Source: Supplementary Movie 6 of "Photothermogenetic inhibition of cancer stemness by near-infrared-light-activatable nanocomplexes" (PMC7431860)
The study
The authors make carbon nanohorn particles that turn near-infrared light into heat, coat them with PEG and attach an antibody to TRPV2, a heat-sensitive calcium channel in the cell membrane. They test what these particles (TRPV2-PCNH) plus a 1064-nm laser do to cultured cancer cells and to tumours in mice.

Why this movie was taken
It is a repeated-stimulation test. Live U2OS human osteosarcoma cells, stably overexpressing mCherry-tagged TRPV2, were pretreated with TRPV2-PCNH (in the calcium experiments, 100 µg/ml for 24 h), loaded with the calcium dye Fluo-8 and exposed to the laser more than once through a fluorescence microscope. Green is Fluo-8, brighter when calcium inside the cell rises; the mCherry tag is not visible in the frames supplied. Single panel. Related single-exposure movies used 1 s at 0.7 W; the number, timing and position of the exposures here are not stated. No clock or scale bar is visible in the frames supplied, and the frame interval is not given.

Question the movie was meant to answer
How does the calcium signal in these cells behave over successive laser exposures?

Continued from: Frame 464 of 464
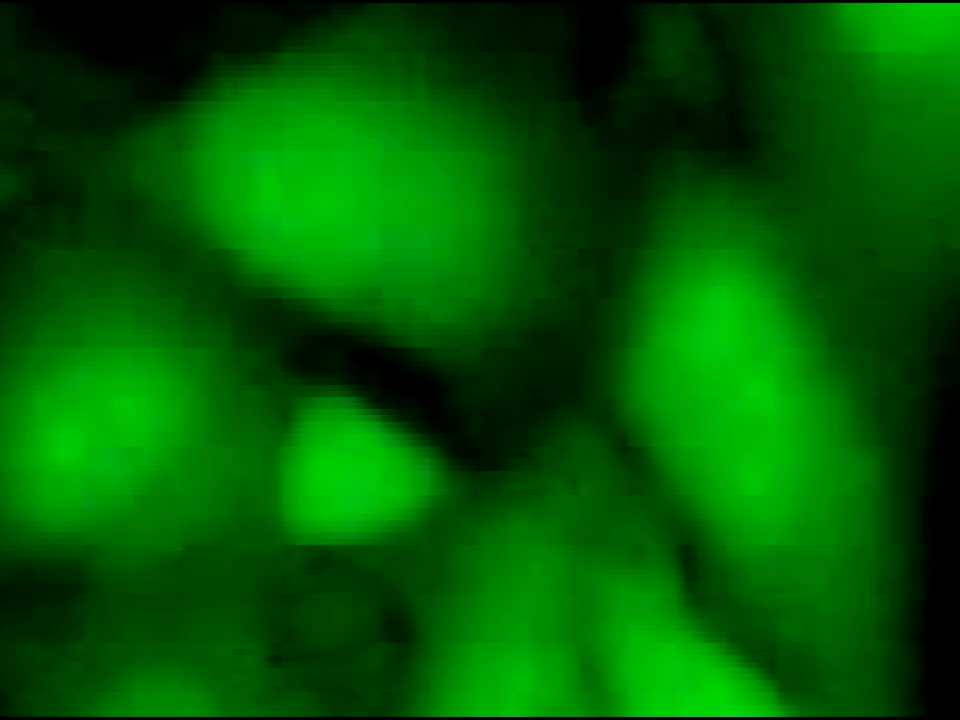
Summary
Resting cells hold cytosolic calcium very low, so opening TRPV2 lets calcium run in from the medium; release from the endoplasmic reticulum may add to it. Nanohorns bound to TRPV2 are designed to heat the channel under near-infrared light. The cells start with steady, moderate Fluo-8 signal (frames 1–45). After a shared dip at frames 46–47, calcium rises first in the upper-left cell and the region beside the rounded cell (frames 52–59), then in the rounded and left-hand cells, the elongated cell and finally the lower-edge cells (about frame 64). A plateau follows by frame 125.

Five further dim phases affect the whole field together, starting at about frames 127, 195, 270, 341 and 413 and each lasting about 24 frames. The second exposure also raises calcium: most cells brighten while dim (frames 133–141), and the lower-edge cells settle roughly half again or more above their first plateau (frame 175 against 125). Later plateaus step down gradually, by a few per cent at a time in most cell bodies and more in thin regions. During the fifth, a local bright burst starts at the lower edge (frame 363), moves leftward and fades by about frame 385. At the end most cells are still well above their start, but the upper-left cell is not.

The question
Largely answered for the pattern, not the mechanism. The first exposure gives a large, sustained rise, the second adds to it unevenly, and the third to sixth add no lasting load. The signal does not return to rest between exposures in most cells, so this is neither a repeated transient from rest nor a steadily growing load.

Laser timing is not shown, but the dim phases very probably mark it. In companion movies, U2OS cells without nanohorns and TRPV2 cells without nanohorns dim by 2–4 per cent for about 24 frames and recover without a sustained rise, as do nanohorn-treated cells that do not overexpress TRPV2. Only TRPV2 cells with nanohorns show the sustained rise, in a cell that starts loading as the exposure begins. If each exposure here was also 1 s, the frames play at about 24 per second, the exposures come about every 3 s and the movie lasts about 19 s. Calcium entry during later exposures could be masked by dimming or by Fluo-8 near saturation. The display is compressed in the rounded cell but not clipped.

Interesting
1. The first rise is ordered in space, from upper left to lower edge, and the cells that lagged gained most at the second exposure. A heating gradient, differences in nanohorn load or TRPV2 level, or a signal passed between cells could explain it. The pattern is well supported, the cause is not. Map temperature and mCherry, move the beam, and repeat in calcium-free medium or with a TRPV2 blocker. The species of the tagged channel matters too: rat TRPV2 opens above 50 °C (PMC4907692), while human TRPV2 has been described as heat-insensitive (PMC11875310).

2. The shared dips deepen, from about 17 per cent in the rounded cell at the first exposure to nearly 40 per cent at the last, against 2–4 per cent without nanohorns. For the related dye fluo-4, saturated signal falls only about 15 per cent between 22 and 37 °C, while warming also tightens calcium binding (PMC9371657). Stronger heating, a heat-driven focus shift or some calcium clearance may therefore contribute. Repeat with a calcium-insensitive dye and a ratiometric sensor.

3. The cell at the upper left edge responds first and strongly, then fades at every plateau after the second and ends near its starting level (frames 175, 340, 411, 464), as the dark space beside it widens. The field drifts too little to carry it out of view. It may have cleared calcium, leaked dye or retracted; the fading is certain, the cause is not. A membrane marker and propidium iodide would separate these.

4. The lower-edge burst (frames 363–385) crosses cells and a dark space in one direction. It may be a calcium wave, or dye-filled fluid from a damaged cell outside the view; confidence in either is low. A wider field with a dead-cell dye would tell.

